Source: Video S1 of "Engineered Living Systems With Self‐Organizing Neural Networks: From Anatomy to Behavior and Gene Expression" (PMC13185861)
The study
The authors build small living constructs from Xenopus laevis embryonic tissue. Ectoderm cut from a blastula (animal cap) heals into a ball whose surface grows beating cilia. In "neurobots", clumps of neural precursor cells are placed inside before it closes. The authors examine the anatomy, movement and gene expression of these constructs.

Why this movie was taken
It is part of the calcium imaging. The implanted cells come from embryos injected with mRNA for the calcium sensor GCaMP6s (brighter when calcium rises); the outer shell comes from albino embryos, so that pigment does not hide the signal. The neurobot was flattened under a coverslip for 3 h the day after it was made, then released, to help keep it in focus. It is unrestrained, filmed from one fixed focal plane on a custom widefield fluorescence microscope. Single grayscale panel, not corrected for motion. The related figure used 10 min at 5 frames per second; whether this file covers all of it, and its playback speed, are not stated. No scale bar or clock is visible in the frames supplied.

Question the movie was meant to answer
How does fluorescence from the implanted cells behave over time, and how does the construct move meanwhile?

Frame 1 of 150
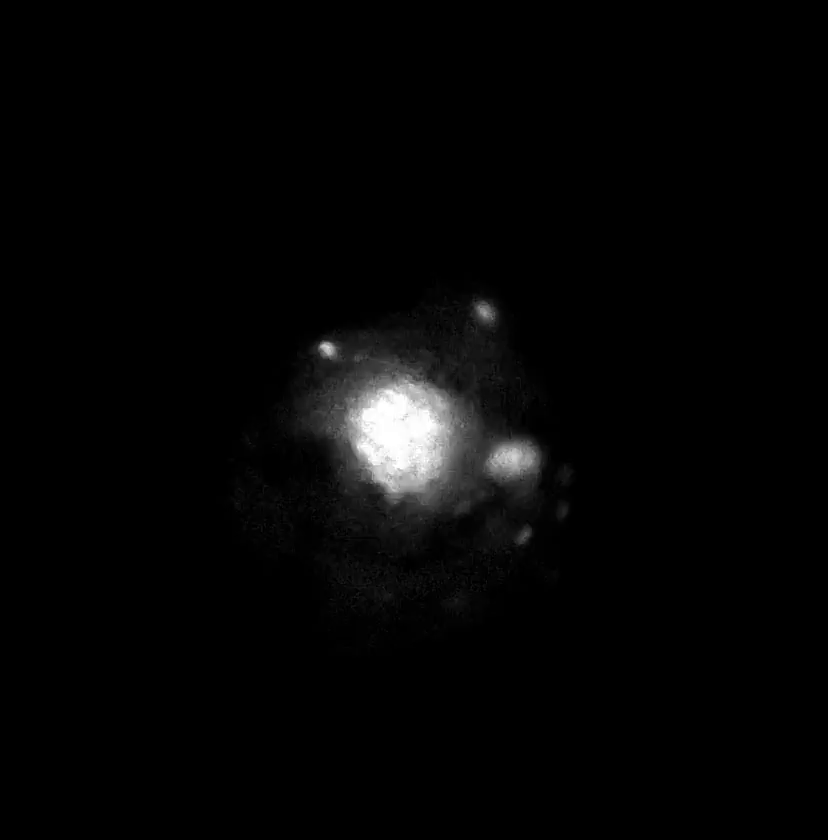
The neurobot pairs two tissues: an outer ectodermal shell, whose multiciliated cells normally drive fluid across the surface and so push or spin the whole body, and an inner implant of neural precursors that may be maturing into neurons. Only the implanted cells were given GCaMP6s, which brightens when calcium enters through channels or is released from internal stores, so the experiment asks whether these cells change their calcium while cilia carry the construct about.

At this moment most labelled cells sit together in one large central mass, with a smaller cluster to one side and several isolated spots toward the periphery, probably single cells or small groups that separated during implantation or migrated afterward. The unlabelled albino shell is barely detectable as a faint haze around them, probably scattered light and yolk autofluorescence, and its cilia cannot be seen.

Brightness in a single frame does not show which cells are active, since it also reflects how much sensor each cell inherited, how many cells are stacked in depth, and focus. The core is so near saturation that calcium rises there could be hidden, so the separate cluster and isolated cells should be the more readable reporters. Neither calcium dynamics nor swimming can be judged yet.

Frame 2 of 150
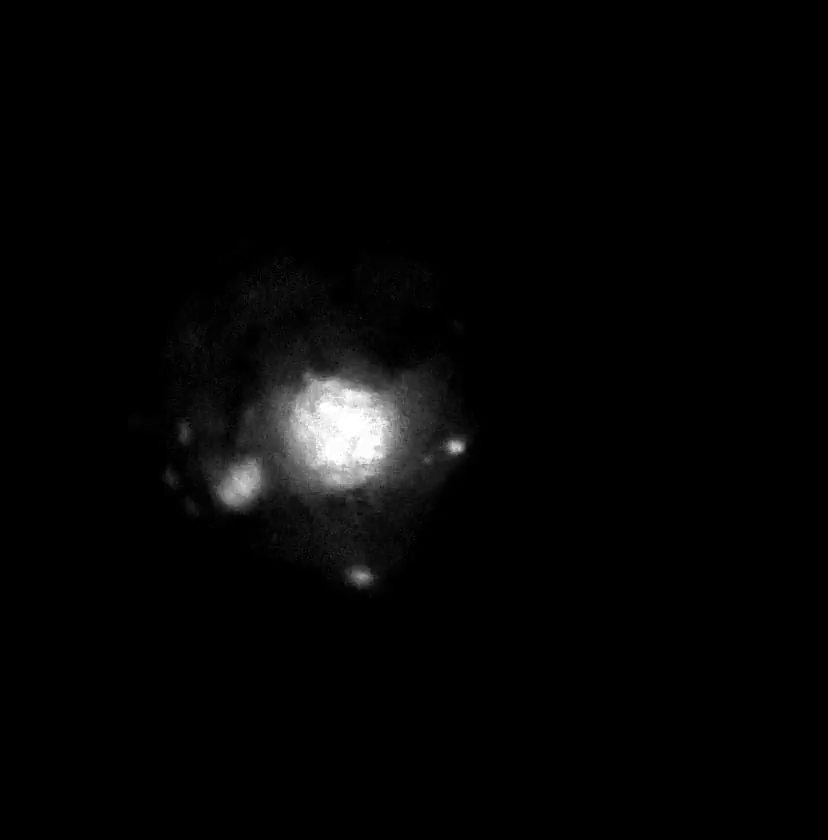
The neurobot has turned and shifted as one body, carrying its implanted cells with it. The lateral cluster and the isolated cells all swing around the core by the same amount, roughly 140° clockwise (or about 220° the other way; two frames cannot say), and keep nearly the same distances from it and the same order around it. They are therefore fixed in the tissue rather than migrating, and the construct spun roughly in the focal plane without flipping over. The core also moved sideways, by about half its distance to the cluster.

Cilia on the unseen shell probably drive this: if their beating is unevenly distributed or aligned, it yields net torque as well as thrust. Drift in the surrounding water could add to the displacement.

One peripheral cell near the cluster is dimmer. Its calcium may have fallen, but a slight tilt out of focus would look the same. The brightest part of the core has turned with the body, so its new position is not evidence of a calcium wave.

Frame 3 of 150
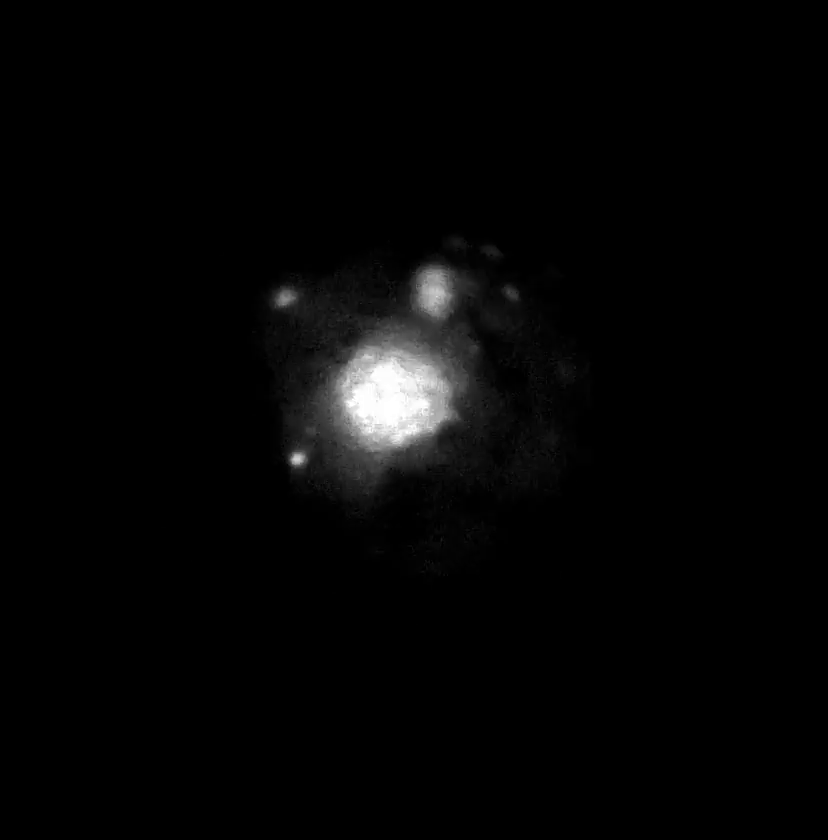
The neurobot has made another in-plane turn nearly identical to the last, which suggests that its ciliary torque is steady. The cluster, the isolated cells and a small protrusion on the core's edge all swing about 140° clockwise, or an equivalent turn, since direction and extra full turns remain unresolved. Their order and distances from the core barely change, so the implant turns rigidly with the shell, without flipping.

The core's shift need not be swimming, as my previous note may have implied: a core lying off the spin axis would orbit it, and turning about a point just outside the core's centre could account for this step. A persistent imbalance in beating around the shell probably sustains the spin, though the cilia are unseen.

The cluster and the brighter isolated cells keep similar intensity, giving no clear calcium transient between these two moments. Brief transients could fall between them, and core saturation could mask others. The peripheral cell that had dimmed near the cluster has not dimmed further, so that small change gives no sign of a continuing fall in calcium.

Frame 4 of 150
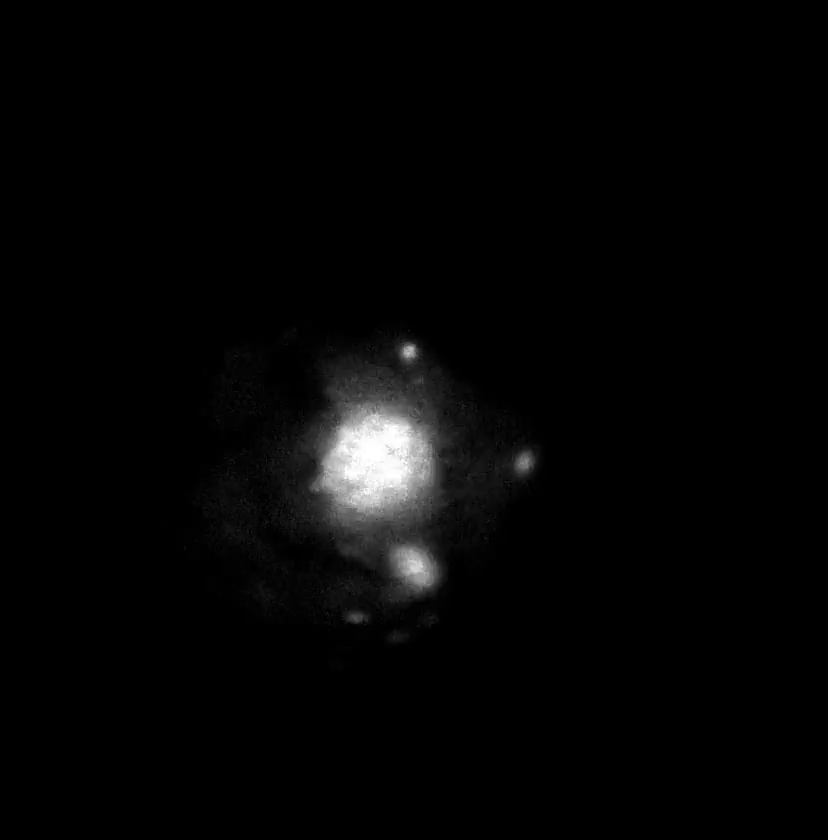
The neurobot is holding its spin: the cluster, the isolated cells and the core's protrusion all swing through about 140° clockwise, or an equivalent turn, for the third interval in a row. Such regularity favours sustained torque from the ciliated shell over chance water currents, though it cannot show whether the implanted cells influence the beating.

The core's displacement again fits orbiting without net swimming. A turn of this size would place the pivot inside the core, toward the edge facing away from the cluster, so the implant probably sits off the construct's spin axis. Slow drift may still be superimposed.

The labelled cells keep their spacing, including the faint trio beyond the cluster, so neither migration nor a marked tilt is evident. The two brightest isolated cells change little, and the cluster's slightly brighter centre could be a focus effect. No clear calcium transient is resolved; the core's patchy brightness largely turns with the tissue, and saturation still limits its readout.

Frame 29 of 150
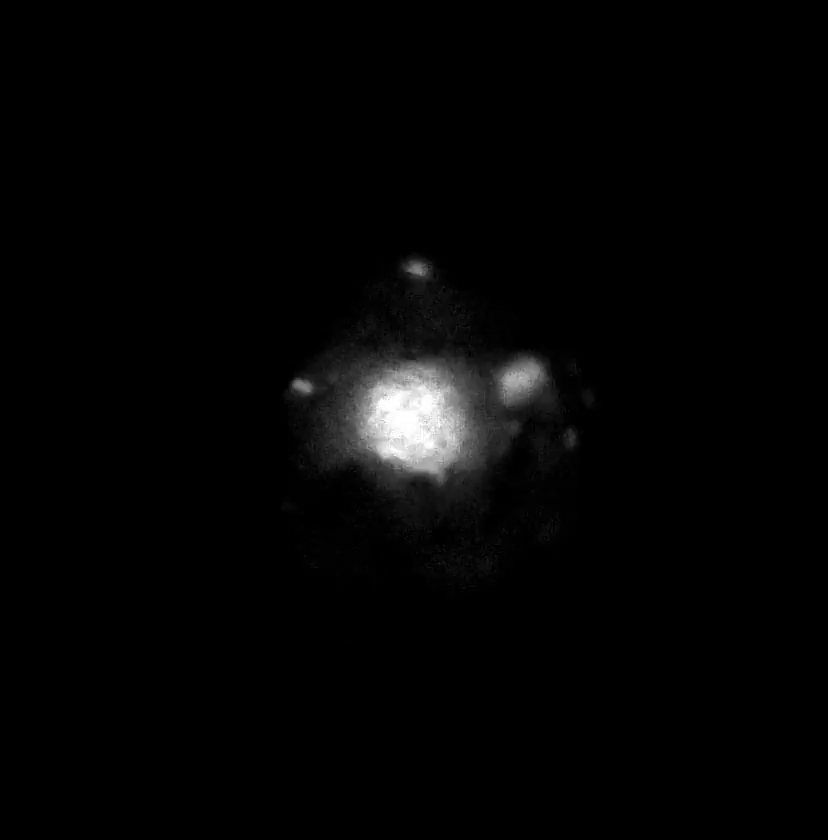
The implanted cells have begun to show separate, brief fluorescence rises, most simply calcium transients, while the neurobot keeps spinning. One cell beyond the cluster jumped to more than twice its brightness at frame 5, fell back, rose again around frames 9 to 12 and was quiet by 14. A small cell between cluster and core came up from near the haze at about frame 20, peaked around 24 at roughly four times its starting level and is now fading. A patch on the core's edge, next to its protrusion, also flashed at frame 21. The cluster and the more distant isolated cell did not rise with them, which argues against a whole-body tilt or a lamp change; a local focus effect is not fully excluded, nor is it known whether these cells are neurons.

The spin continues at about 140° clockwise per frame, or an equivalent (134 to 143°). The core circles a nearly fixed pivot, so the shell's presumed ciliary forces give torque but little net travel, and the labelled cells keep their places in the tissue.

The core is slightly less saturated, probably from bleaching.

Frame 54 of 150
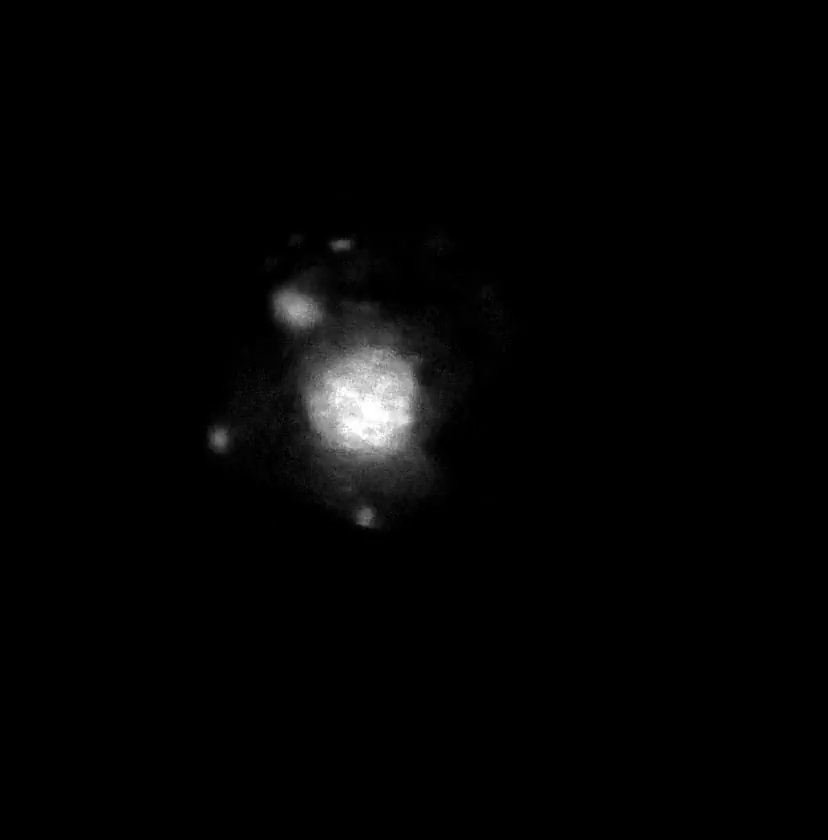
Calcium rises continue in individual implanted cells, now including two that flare together. The small cell between cluster and core brightened repeatedly from about frame 33 to 47, then faded. At frame 52 two other cells, one lying between it and the core, the other beyond the cluster, jumped within one frame to several times their previous brightness. Both decayed over the next few frames; now the inner one is nearly gone and the outer is still slightly raised. This fast rise and slower decay is what GCaMP6s gives after a calcium transient. A tilt is unlikely, because the cluster, the two isolated cells and the outer cell's immediate neighbours stayed level. The coincidence could reflect coupling, a shared trigger or chance; one event cannot decide, and calcium alone does not prove neuronal firing.

The neurobot is still turning steadily as one body, at about 140° clockwise per frame or an equivalent, so the shell's presumed ciliary torque has hardly changed and the cells remain anchored.

Beneath the flares, core and cluster have both dimmed, the cluster by about 15% since the opening frames. Shared fading is expected from bleaching, although focus drift may add to it.

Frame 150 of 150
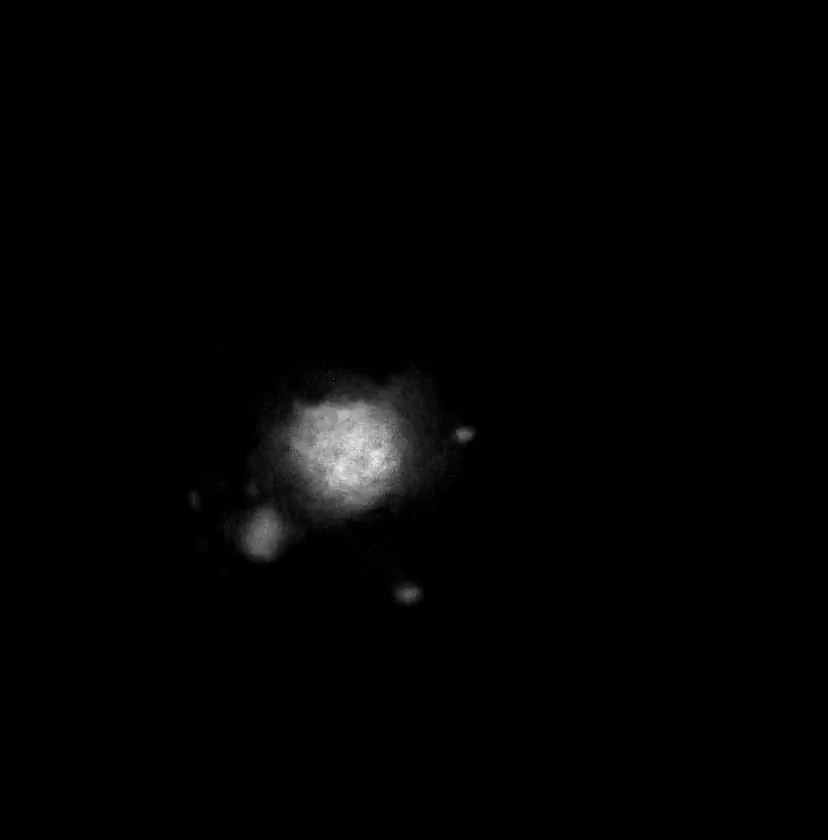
Calcium rises have spread beyond single cells to part of the core and to the cluster. At frame 83 the small cell between cluster and core flared about eightfold; in the same frame a patch of core beside the protrusion began to brighten, widened to about a third of the core by 87 and faded by about 93. Near frame 132 a nearly invisible cell beyond the cluster appeared and stayed bright for about six frames. The cluster then roughly doubled its brightness at 138 and was back to baseline within a few frames. At the cluster's peak, the core and isolated cells did not brighten, so these are local transients rather than tilt. At frame 150 all are quiet.

The spin never stops but its rate varies: about 131° clockwise per frame around frames 73 to 86, about 148° from 92 to 113 with a peak of 161°, then back to about 134° within two frames. Direction is unresolved, so which phase is faster is unknown. Ciliary torque or drag probably changed. The first shift preceded the core's rise and the second followed it, so no causal link is shown.

Travel is small. The underlying signal has declined everywhere, consistent with bleaching.

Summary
The neurobot combines an unlabelled ectodermal shell, presumably driven by surface cilia, with implanted neural precursors that report calcium through GCaMP6s. From frame 1 to 150 it spins in place without flipping, and the core circles a pivot that hardly moves. The turn is about 140° clockwise per frame until about frame 60, about 131° around 73 to 86, about 148° from 92 to 113 (peak 161°), then about 134°; direction and extra full turns are unresolved. Labelled cells keep their order, and their spacing grows by only a few per cent, so the implant is locked to the shell.

Within this rigid body, separate cells and regions flare and recover: a cell beyond the cluster (frames 5 and 9 to 12), a small cell between cluster and core (20 to 28, 33 to 47, and sharply at 83), two cells together at 52, part of the core from 83 to about 93, another outer cell from 132, and the cluster at 138. Beneath these, fluorescence declines in all labelled groups.

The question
The movie largely answers it. Fluorescence shows repeated, local, transient rises on a falling baseline. They are best read as calcium transients: most rise within a frame or two and fall over several, stay at fixed places in the tissue, and leave other labelled cells level, which tilt, lamp changes or bleaching would not do. The companion motion-corrected video shows the same flashes in frames 52, 83 to 88 and 138. Movement is persistent in-plane rotation with little travel. In other work, motile Xenobots without neural implants also rotate characteristically [PMC12015265], so rotation alone does not imply neural control.

What stays open is whether the active cells are neurons, whether they signal to each other, and whether they affect the cilia. Frame interval, rotation direction and a calcium-insensitive reference are missing, and early saturation may hide core events.

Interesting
1. Activity is mostly asynchronous, but two separated cells flare in the same frame (52), and at 83 a small cell flares as the core patch begins to brighten. Coupling, a shared trigger or chance could explain this; I am confident of the flares, not of a network. Xenopus neural progenitors do show spontaneous calcium spiking [PMC6515432], but so do multiciliated progenitors, asynchronously and cell-autonomously [PMC12274442]. Cell-type markers, with sodium-channel, gap-junction or IP3-receptor block, would separate these.

2. The core's rise at 83 starts near the protrusion, close to a patch that flashed at 21, and widens over about four frames. It may be a spreading wave or several cells recruited in turn; scattered light enlarges its apparent area. Faster volumetric imaging with a reference dye would test it.

3. The shell's rotation rate shifts about ten frames after the core's rise begins, then returns abruptly near frame 114. One sequence cannot show cause, and an earlier shift preceded the rise. Simultaneous flow and cilia imaging, with neural activity blocked and with implant-free shells, would test whether calcium activity influences ciliary torque.

